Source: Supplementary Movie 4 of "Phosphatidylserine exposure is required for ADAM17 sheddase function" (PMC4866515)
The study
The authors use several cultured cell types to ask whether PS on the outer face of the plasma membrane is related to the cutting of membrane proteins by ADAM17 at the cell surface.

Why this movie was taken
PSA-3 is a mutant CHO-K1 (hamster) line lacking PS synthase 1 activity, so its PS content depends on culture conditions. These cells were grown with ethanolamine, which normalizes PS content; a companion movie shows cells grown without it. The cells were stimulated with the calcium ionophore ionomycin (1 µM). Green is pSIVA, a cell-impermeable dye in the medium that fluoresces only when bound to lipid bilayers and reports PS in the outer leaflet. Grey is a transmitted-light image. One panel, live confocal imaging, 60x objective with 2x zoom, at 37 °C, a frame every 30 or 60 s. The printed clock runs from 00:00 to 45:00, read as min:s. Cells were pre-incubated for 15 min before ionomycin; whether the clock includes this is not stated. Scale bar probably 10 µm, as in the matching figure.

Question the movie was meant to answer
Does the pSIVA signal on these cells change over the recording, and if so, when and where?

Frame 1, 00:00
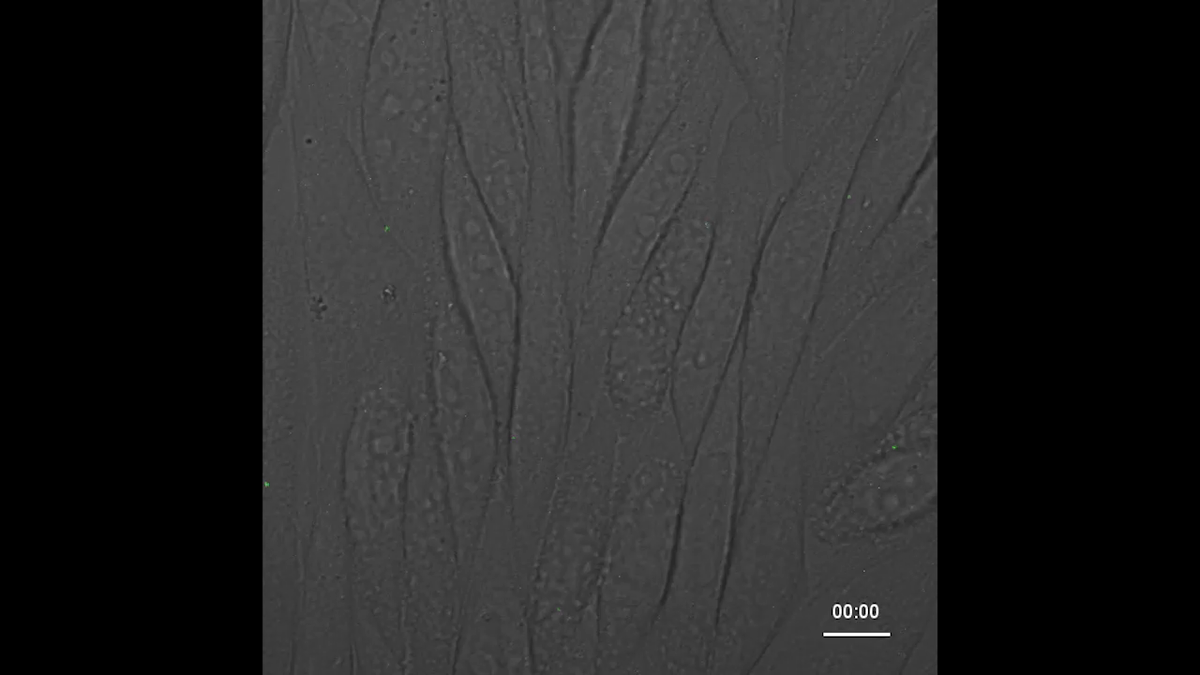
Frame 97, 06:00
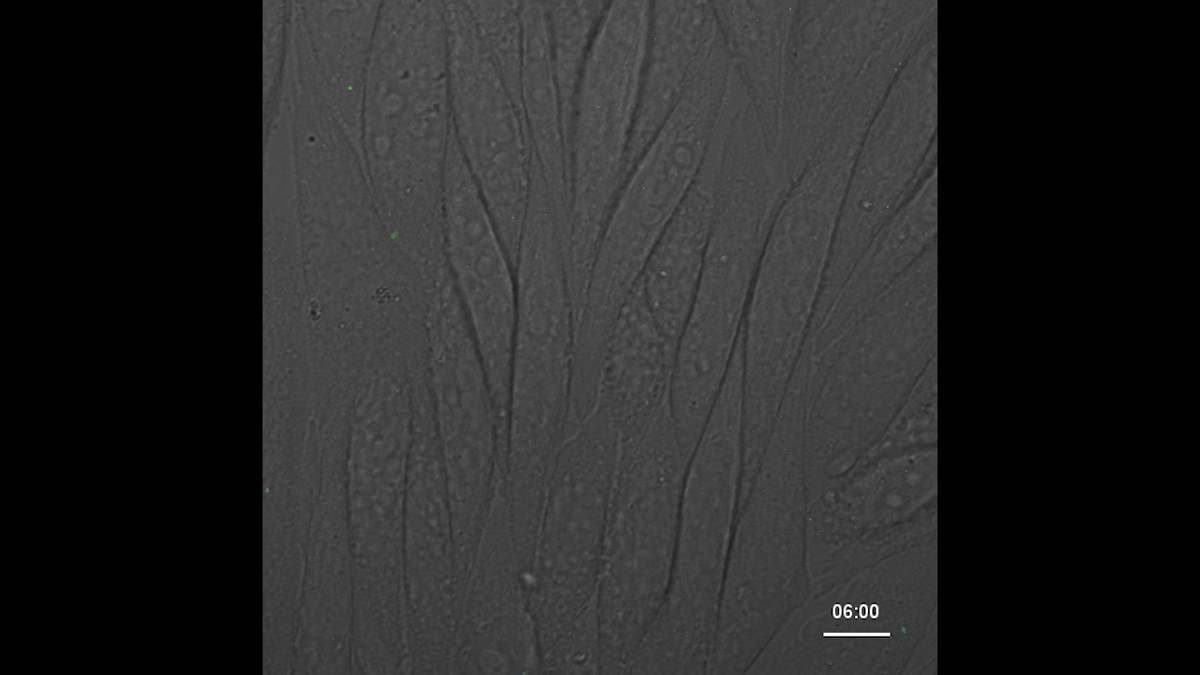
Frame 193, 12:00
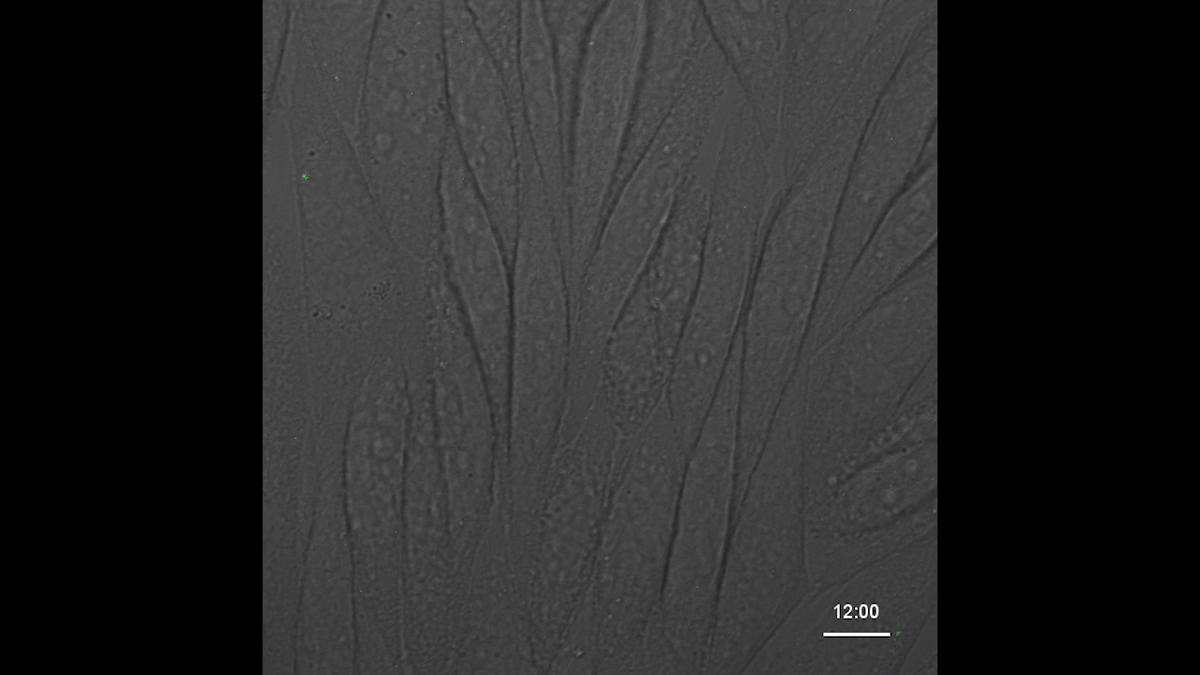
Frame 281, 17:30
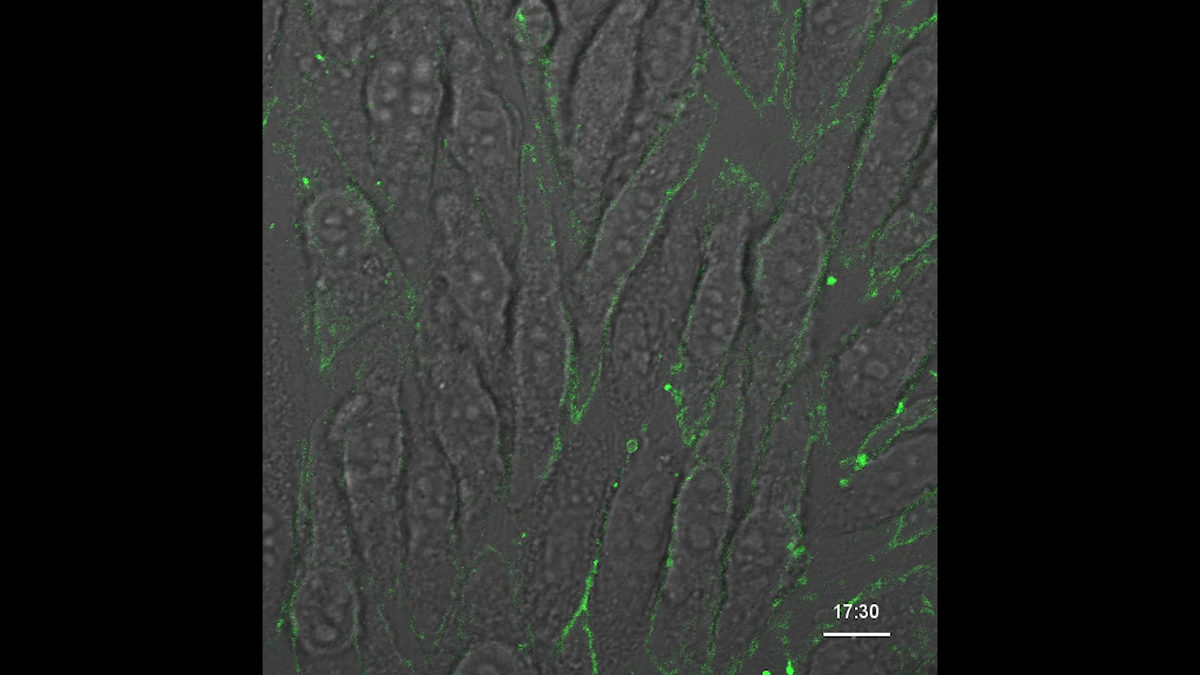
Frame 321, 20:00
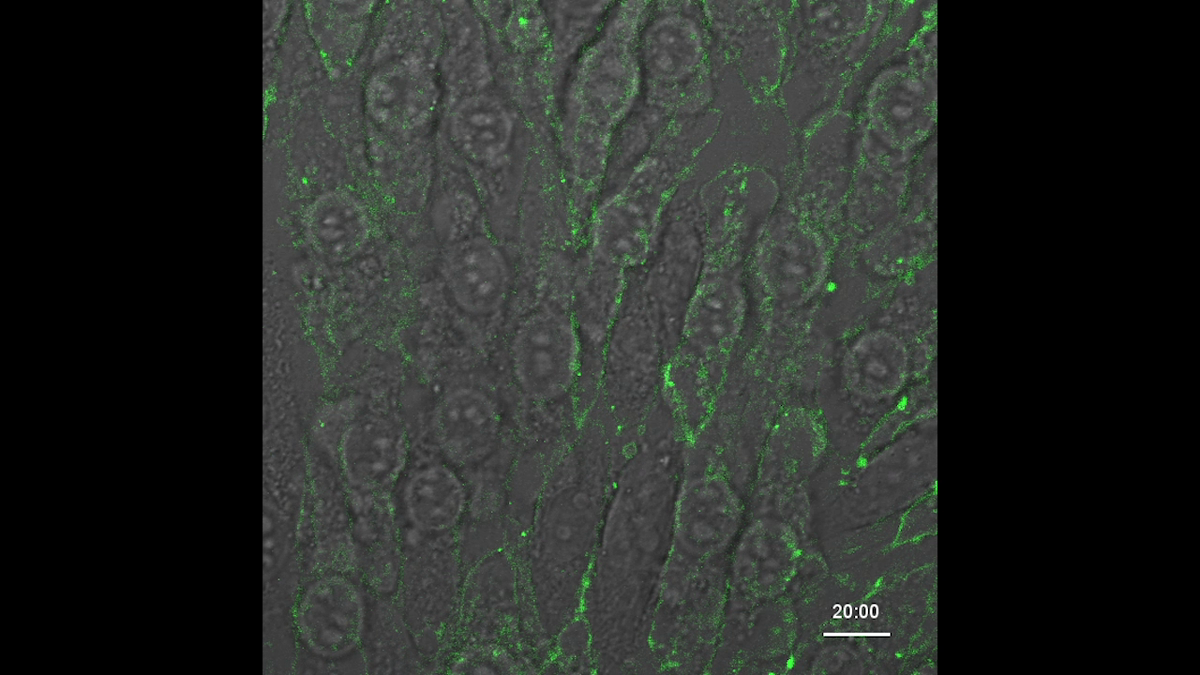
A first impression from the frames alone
Cells that were granule-rich before ionomycin may be the ones that expose PS late. Seen: in the quiet period a few cells stand out by dense granules: one central, one at the bottom centre, and one at the right edge with granules along its flank. After onset, the cells at about the same places stay nearly dark while neighbours are outlined. The central and lower ones gain outlines at about 21:00-26:00, and the right-edge one changes only from about 35:30. The granular lower-left cell at the start also sits in a weakly labelled area. Inference: a pre-existing state could delay the response, such as large acidic or calcium-buffering vesicles, a different cell-cycle or stress state, or low scramblase. The notes treat lateness as random calcium load or scramblase variation and do not link it to the pre-stimulus appearance. Weaknesses: only about three cells, and cells shift at onset, so their identities are probable rather than certain.

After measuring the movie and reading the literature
Five late cells; granule link not established
Five of 22 hamster cells reacted to a calcium-raising drug minutes after their neighbours, and although grainy cells were over-represented among the late ones in this single field, one late cell was smooth, a grainy strip responded first, and two companion movies showed no such link.

The claim cannot be fully tested here: granularity was not scored blind, there is no calcium or organelle dye, and no second field of ethanolamine-fed cells was supplied. The repeat that could be run, in two companion movies, found no link.

Ionomycin arrives at clock 15:00; the paper's Fig. 3b has a 15-minute baseline and green starts then. Most cells soon contract around a ringed, rounded nucleus, which gives a per-cell clock independent of pSIVA outlines shared with neighbours. At 20:00, 5 of 22 tracked cells have not changed: two in the centre (read as one by the first reader), two at the bottom centre and one at the right edge. Sixteen others have; the remaining one, cut by the frame edge, had already surged in texture. The five change from about 22 minutes to after 36, and pSIVA over them is mostly late, faint or absent.

Are the late cells the granular ones? In part. Of the seven cells with most small blobs, four are late; of the other fifteen, one. Across nine detector settings and three quiet windows p runs from 0.002 to 0.20. Dropping the adjacent central pair gives 0.036 to 0.73, and merging adjacent late cells into three groups gives 0.010 to 0.31. All are uncorrected, and I knew the outcome when drawing areas.

Individual cells break the rule. At the right edge the granules lie outside the late cell; the strip that carries them withdraws and turns green at 15:30, among the first signals, while the cell beside it stays dark to about 37 minutes. One late cell is smooth. Three granular cells change shape on time; two of these are dim in pSIVA, but so are less granular neighbours.

In PSA-3 cells without ethanolamine, 8 early and 14 late cells have equal granule density (p 0.53-0.66). In eight HaCaT areas granularity does not follow onset (rho -0.13) and only weakly follows brightness (rho 0.52, p 0.18); one granular area stayed nearly dark.

The paper reports whole-field area only and does not discuss single-cell delay or granules. Lysosomes can buffer calcium entry (PMC5233950), so a mechanism is conceivable but untested here.

I conclude that the late cells are real and most likely ordinary variation. A granule link is not established: it is a suggestive association in one field with about three independent late groups, one misassigned example and no repeat elsewhere.

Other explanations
1. A vesicle-rich state delays the response (about 12%). Seen for: 4 of the 7 most granular cells are late versus 1 of 15 others; M, N, W. Against: early granular strip at the right edge, smooth X late, F/E/A on time, no link in Movies 2 and 5. Mechanism (calcium buffering, stress, cell cycle): untested.

2. Local neighbourhood: adjacent, possibly sister or covered, cells respond together (about 30% that it contributes; compatible with the main explanation). For: M+N and W+X are adjacent pairs. Against: direct neighbours L, O and Y respond on time. Untested.

3. Focus, overlap and scoring artefact as full explanation (about 8%). For: granules look weaker by 14:30 in several cells, the granularity test weakens from the first to the last quiet minutes in several settings, areas not drawn blind, outlines shared. Against: lateness itself is plain in transmitted light.

4. Late cells are unresponsive until damage occurs. Cannot be separated: M and N shrink, brighten and later swell; no viability dye.

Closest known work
PMC5233950 (opened in passages) is nearest to the idea: TFEB-driven increase of peripheral lysosomes lowers cytosolic calcium after store-operated entry in HeLa. Same: vesicles buffering calcium. Differs: no PS, no ionophore-triggered scrambling, no natural cell-to-cell variation.
PMC4866515 (source, opened): same field, whole-field area only.
PMC6345885 (opened in passages): ionophore-activated TMEM16F scrambling in Jurkat; passages returned say nothing on granularity or lag.
PMC12595458 (word search only, no hits).
PMC8371123 (abstract opening only).
Left as new: only an untested within-field association between granularity and late response; ten or fewer searches found no paper on it.

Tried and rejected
Raw local contrast as granularity: dominated by cell edges, replaced by isotropic-blob counts. Texture rise as an onset clock: does not separate the classes (at 20:00 late X has risen as much as early E and P; early T is back to baseline), so lateness rests on nuclear rounding by eye. pSIVA-onset correlation: positive, but dim left-side cells and shared outlines contribute, so not relied on. My first reading that Movie 2 runs opposite is withdrawn: two granular areas were brightest at 25 min (brightness rho 0.52, p 0.18) but the third most granular stayed nearly dark and a smooth area was among the earliest, so there is no clear relation. Movie 5 classes were scored by eye at 20:00, areas hand-drawn.

